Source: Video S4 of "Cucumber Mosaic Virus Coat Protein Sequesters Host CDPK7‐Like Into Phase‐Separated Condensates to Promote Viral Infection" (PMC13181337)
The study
The authors look for proteins of the plant Nicotiana benthamiana that bind the coat protein (CP) of cucumber mosaic virus (CMV). They study one of them, the calcium-dependent protein kinase CDPK7-like, and test the physical nature of the bodies the two proteins form together, in leaves and in vitro.

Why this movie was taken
It is the in vitro part of the photobleaching (FRAP) tests. There are no cells. Purified GFP-CMV CP and GFP-CDPK7-like (2 mg/mL each in the matching figure) are mixed, and the condensates they form are imaged by fluorescence. Both proteins carry GFP, so green shows either or both and cannot tell them apart. A laser bleaches GFP in a chosen region, and imaging continues. Single panel, 121 frames. Scale bar 10 µm. A small red clock at top left starts at 0; its last reading is hard to make out (possibly about 4 min 15 s). The text does not give the frame interval, the bleach time or which condensate is bleached.

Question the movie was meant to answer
What happens to the GFP signal of a condensate after it is bleached, and over what time?

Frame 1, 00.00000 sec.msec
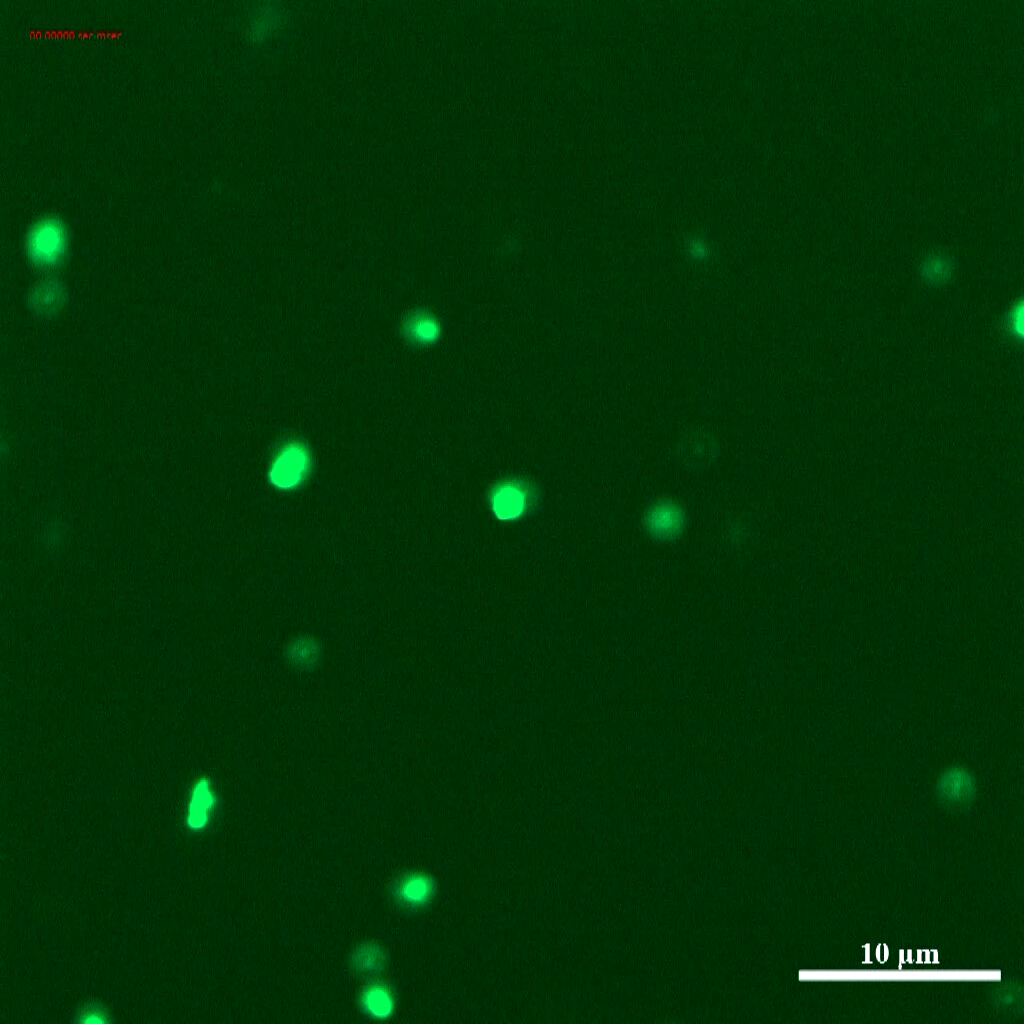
The two purified proteins have already separated from solution into dense bodies, with no cell to help them. CMV coat protein normally packages viral RNA into particles, and its positively charged N-terminal arm can make many weak contacts. CDPK7-like belongs to a plant kinase family in which calcium-binding EF-hands control the kinase domain. When such proteins bind multivalently, they can form a concentrated phase within a dilute one; whether that phase is liquid, gel or solid depends on how quickly the bonds break and re-form.

FRAP will probe this. Bleached GFP stays dark, so signal can return only if unbleached molecules move in, from the rest of the body or from solution. Fast return would mean mobile molecules; little return would mean a bound network or too small a reserve outside.

No bleached gap is evident yet. GFP is concentrated in scattered bodies about 1–2.5 µm across, against dim surroundings. Several look rounded, as surface tension would make them, but one is lobed and elongated, perhaps droplets stuck together or incompletely fused, or a stiffer aggregate. The pale discs are probably bodies out of focus, and the brightest look saturated, which could hide small losses. Shape alone does not establish fluidity, nor can GFP show which protein is where.

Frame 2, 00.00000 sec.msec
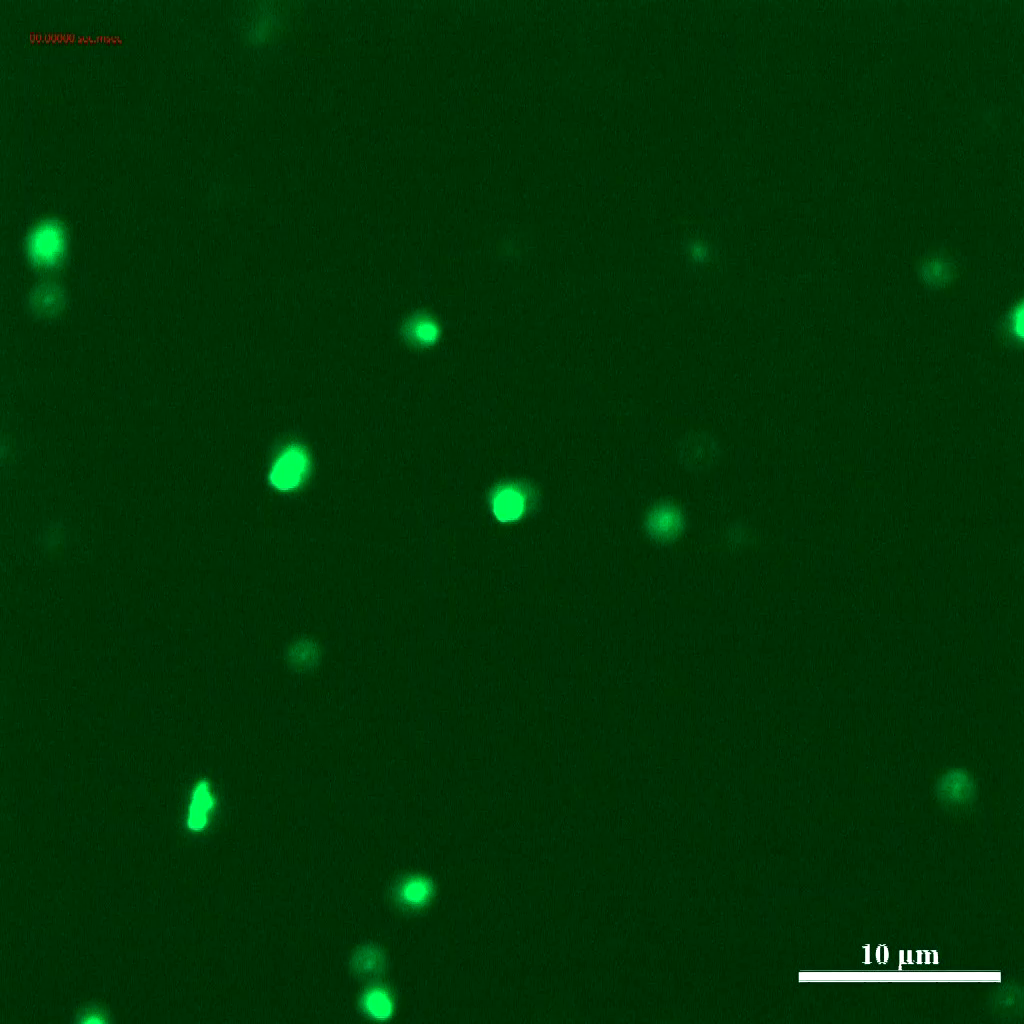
The condensates have not visibly changed. The clock still reads zero, so this serves as the pre-bleach baseline, with no body having lost its GFP signal. Each body keeps its brightness relative to its neighbours, so any later sharp loss confined to one of them can be put down to the laser rather than to general fading.

The bodies also hold their positions relative to one another, including the pale, out-of-focus ones. Free droplets of 1–2 µm in water would jitter by a noticeable fraction of their size within a second, so either very little time has passed or the bodies are resting on the glass or held in a viscous medium. The lobed body has not rounded up, but with no measurable time elapsed this says nothing about whether it is liquid or stiff. Exchange of protein between the bodies and the solution could already be under way, but it is invisible until bleaching marks some of the molecules.

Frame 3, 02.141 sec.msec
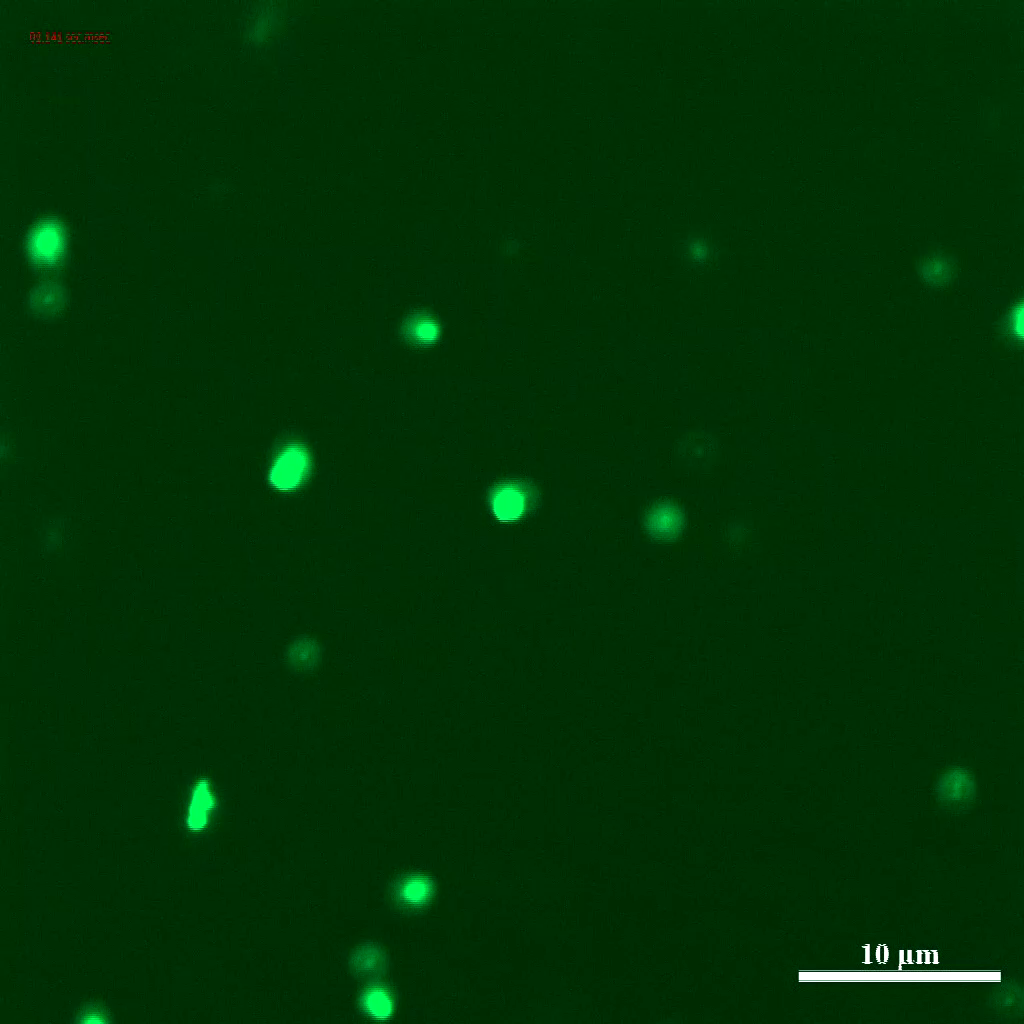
The condensates are unchanged after about 2 s. None has lost GFP signal, so either bleaching has not yet happened or its effect is hidden by saturation in the brightest bodies. Mobility inside them is still untested.

The elapsed time does settle one earlier point. A free 2 µm sphere in water should wander roughly 1 µm in 2 s, yet the bodies, including the pale out-of-focus ones, keep their places to within a small fraction of their width. They are therefore restrained, probably by sticking to the glass or, for those at other depths, by a viscous or crowded medium.

The lobed body keeps its outline too. A very fluid droplet of this size could round up within seconds, so this leans slightly toward slow relaxation. However, viscous liquids can take minutes, and attachment to a surface can also hold a shape, so a liquid state is not excluded.

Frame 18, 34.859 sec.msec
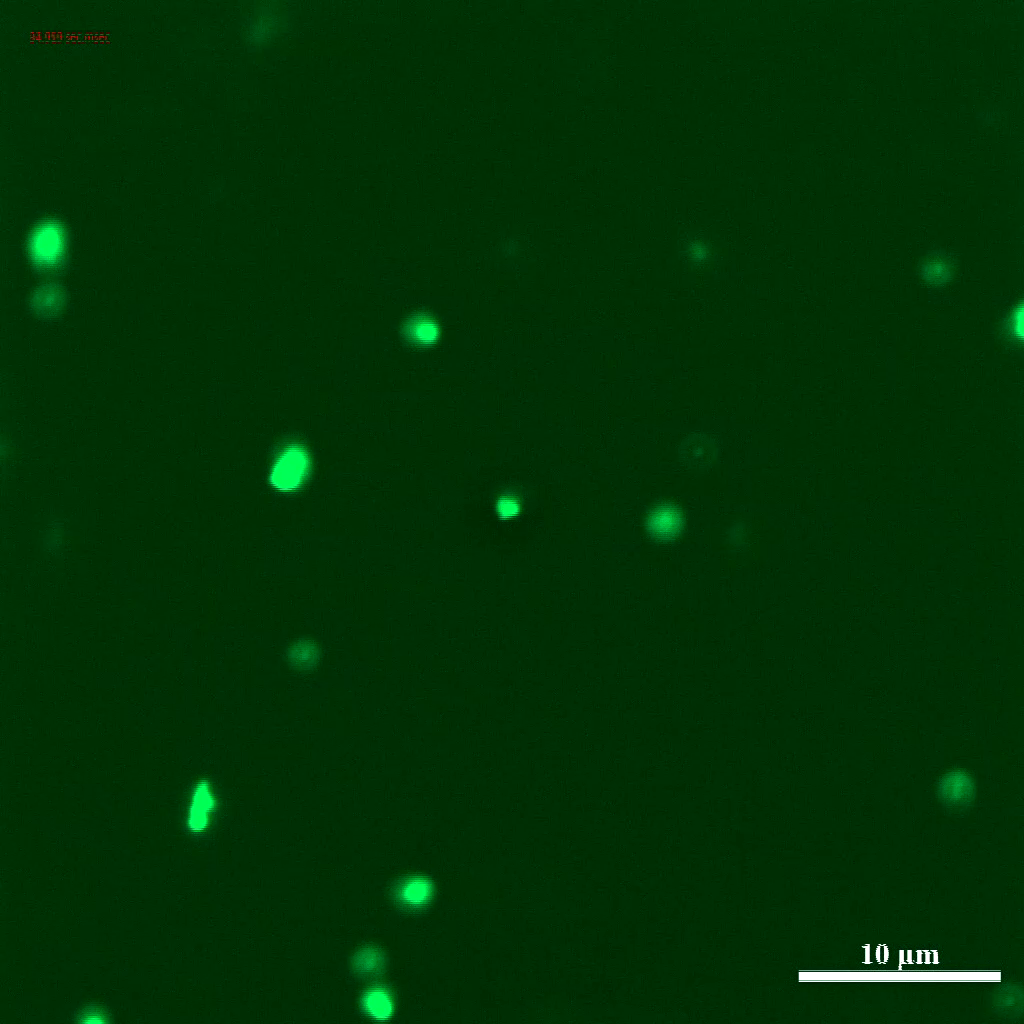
The laser has now bleached the central rounded condensate, and a small part of its GFP signal is returning. Between about 4 and 7 s this body fell from a bright disc nearly 2 µm wide to a lopsided remnant about 0.9 µm wide, while its neighbours kept their brightness, so general fading is not the cause. The condensate probably did not shrink: its rim, which was unsaturated beforehand, fell to roughly 8% of its former signal, and a dimmer body shows less of its width. A faint dark halo, fading out 2–3 µm from the body's centre, appeared at the same moment, so the laser reached the whole body and a margin around it, leaving little unbleached protein inside to mix.

By 35 s the body's total signal has risen about 40% above its low point, over a third of that within the first 2 s, yet the rim regains only about 13% of its former level. Internal mixing cannot raise the total, so unbleached protein is probably entering from solution. However, the halo, which free protein should refill almost at once, fills partly over the same half minute. Some of the rise may therefore be GFP leaving a reversible dark state, which in other systems takes seconds (PMC4169462).

The lobed body still has not rounded up, which strengthens the case for slow relaxation or surface attachment.

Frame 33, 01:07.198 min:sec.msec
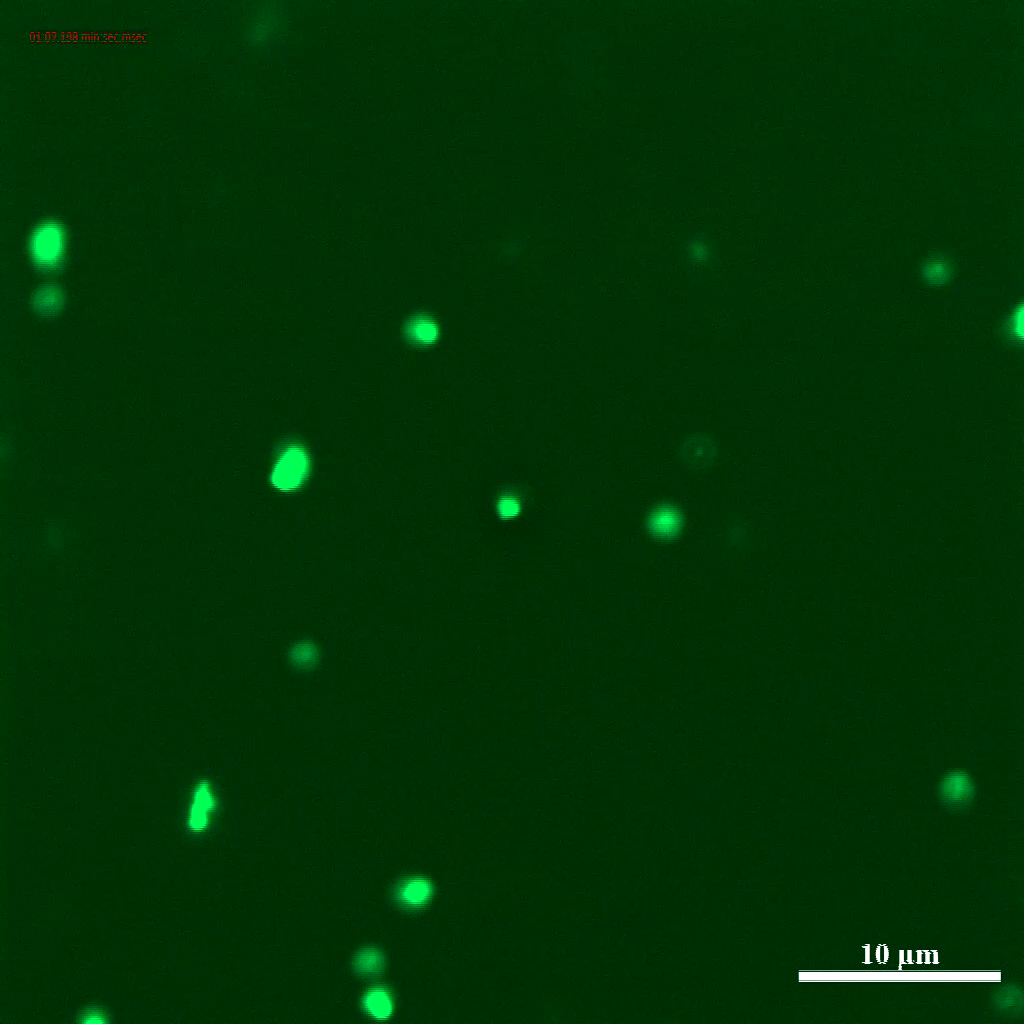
Recovery in the bleached condensate has nearly stalled. Its total signal gains only about 4% over another 32 s, and its bright part is still about 1 µm across, well short of the original disc of nearly 2 µm. Its unsaturated rim reaches about 15% of its pre-bleach level, a rise no larger than focus alone is producing in some unbleached neighbours. The early rise was therefore brief: either a small pool exchanged quickly or some GFP recovered on its own, while most of the protein is exchanging much more slowly or is locked in the network. A depleted reserve of unbleached protein in the dim solution could produce the same plateau.

Because the laser covered the whole body, this plateau mainly reports exchange across the condensate's surface. In other condensates such whole-body recovery can be slow even when internal mixing is fast (PMC9758202), so the movie does not show how fluid the interior is.

The halo around the body is still filling from its outer edge but remains about 5% darker than the background close to the body. Neighbouring condensates show no general fading, so imaging loss is not what holds recovery down. The lobed body still keeps its outline, although one tip has begun to dim.

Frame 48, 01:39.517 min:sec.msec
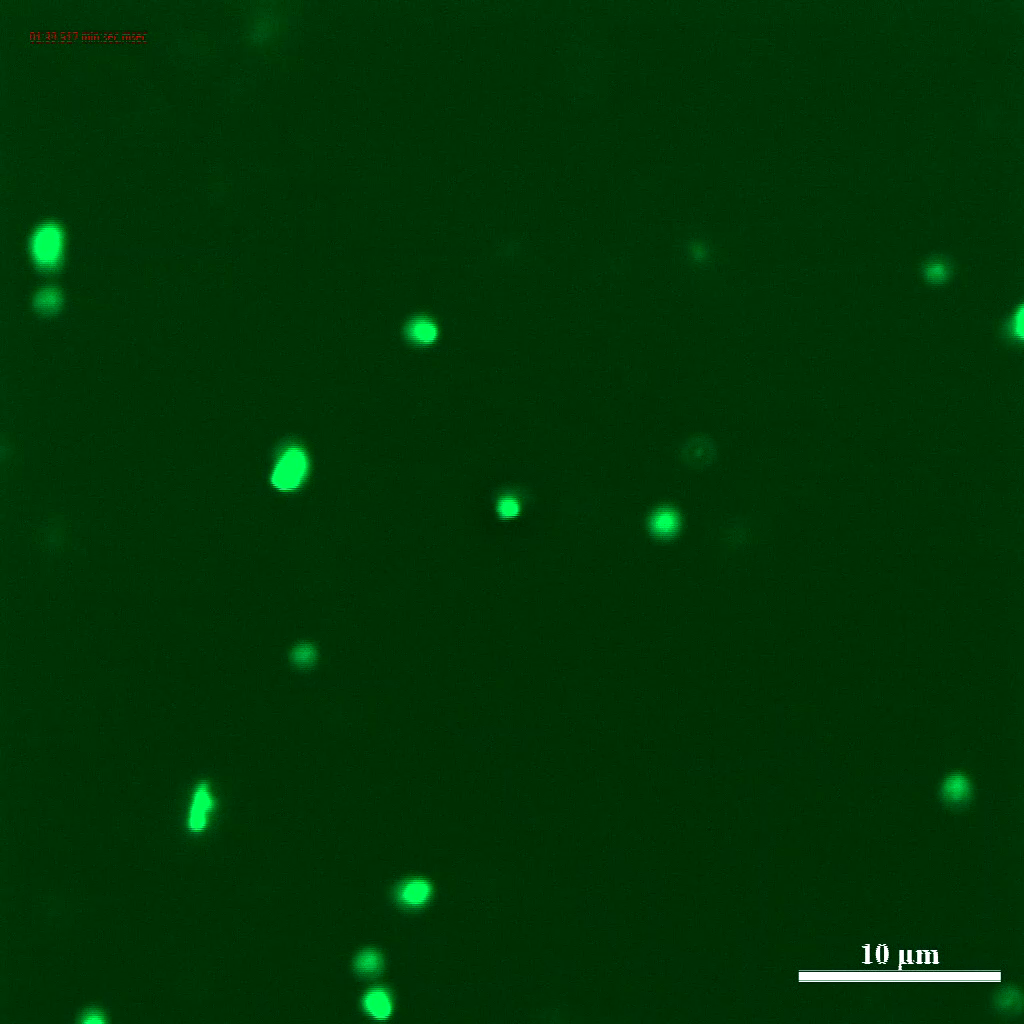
The bleached condensate shows no clear further recovery, so whatever exchange continues is too slow or too small to register over these 32 s. Its bright part remains about 1 µm across, with only a faint glow beside it. About a minute and a half into the recording, this strengthens the case that whatever returned early was a small, brief component. A bound network or a scarce unbleached reserve would still look alike, and saturation could hide slow filling of the core.

Several dim neighbours look slightly tighter and brighter at their centres, probably from a small focus drift rather than protein uptake, so equally small changes in the bleached body should not be read as exchange.

The halo has also almost stopped filling and stays slightly darker than the background next to the body. Dissolved protein would have erased it long ago, so some of the dim background is probably protein adsorbed to the glass. The lobed body still has not rounded up, which fits slow relaxation or surface attachment, but its tip keeps dimming, so it is probably leaving focus.

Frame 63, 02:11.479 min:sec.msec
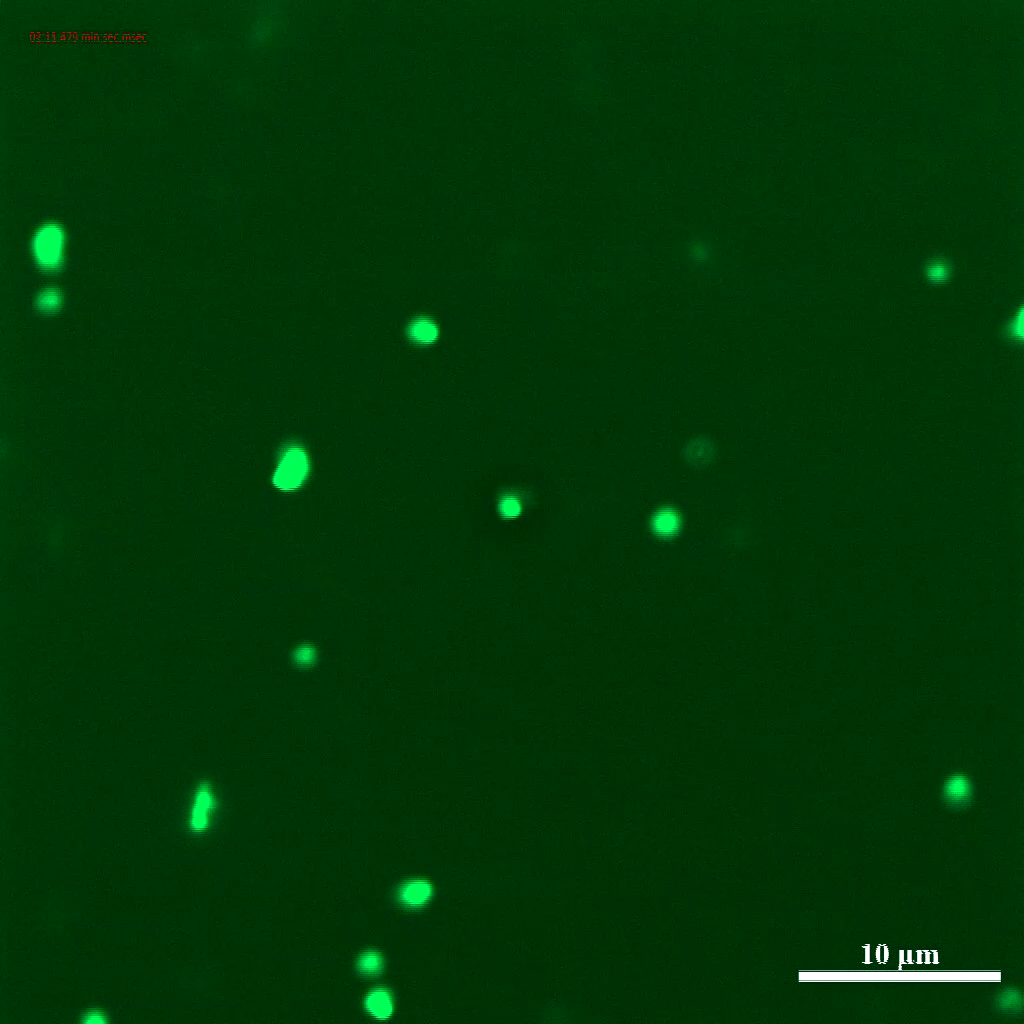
The bleached condensate has reached a plateau. Over another 32 s its bright part stays about 1 µm across and its total signal does not measurably change, so no further net entry of unbleached protein can be seen. The glow beside it is only marginally stronger, and saturation could still hide slow filling of the core.

Several unbleached condensates now look tighter and brighter at their centres. The change is gradual and appears in widely separated bodies, so it fits continuing focus drift better than protein uptake. The lobed body does the opposite: its saturated area shrinks by about a fifth as its tip and edges dim. It probably lies at a different depth and is leaving focus, so its changing outline says little about whether joined droplets are fusing. It has not rounded up.

The background has begun to brighten everywhere, and the dark halo around the bleached body shows a little more strongly against it. If focus is moving toward a protein layer stuck to the glass, a bleached patch in that layer would look like this. It would also mean that the mobile reserve is smaller than the background suggests.

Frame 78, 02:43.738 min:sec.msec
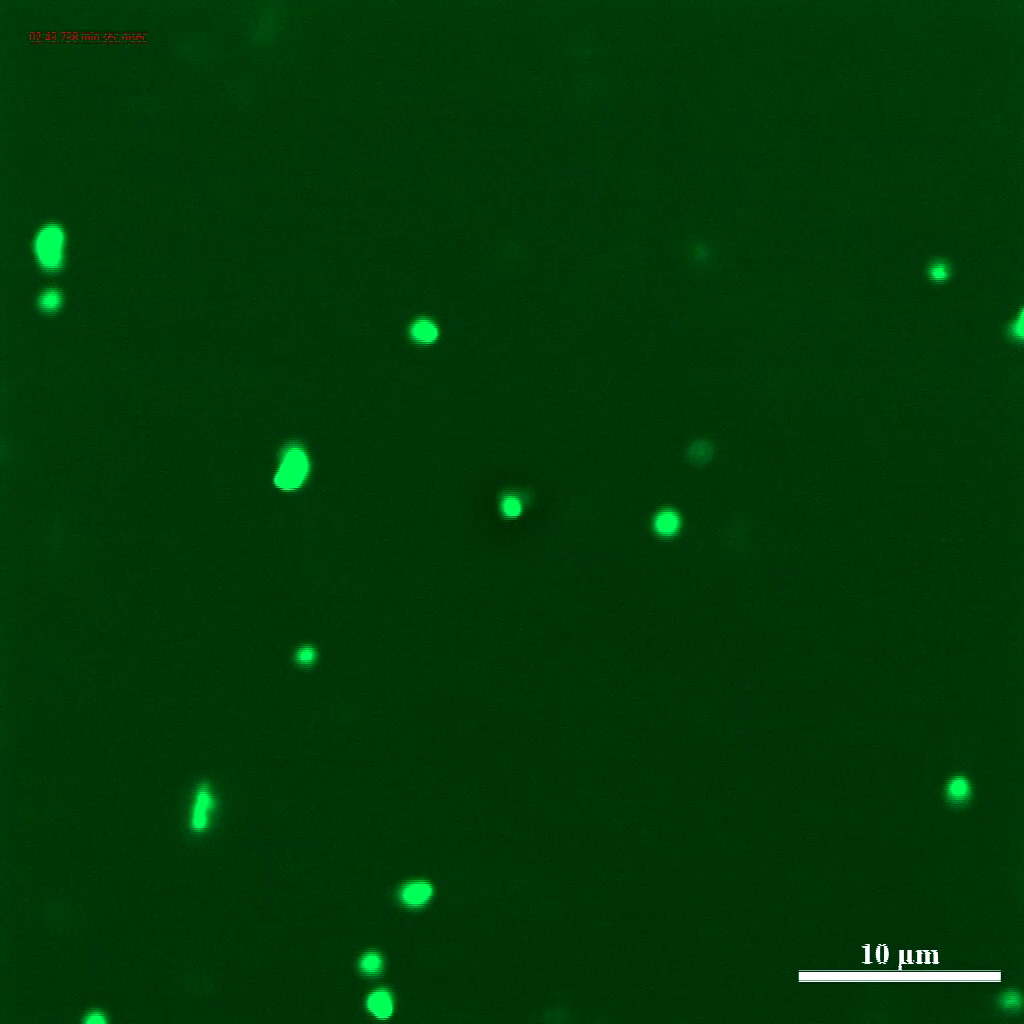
The bleached condensate remains at its plateau, with no clear net entry of unbleached protein over another 32 s. Its bright part is still about 1 µm across. The core looks slightly longer and the glow beside it a little clearer, but unbleached neighbours also keep sharpening and a pale ring has filled into a disc, so focus drift explains this equally well.

The darker halo around the bleached body persists and deepens to about 8% below the still-brightening background. No such halo surrounds the bright unbleached bodies, so it marks the laser's reach rather than a zone that condensates deplete. Its survival for more than two and a half minutes strengthens the case that some background protein is stuck to the glass. With both the body and its surroundings bleached, the plateau mainly reports weak exchange with a possibly scarce supply.

The lobed body keeps narrowing and dimming as it leaves focus. It has not rounded up, but its fading edges make its outline harder to judge.

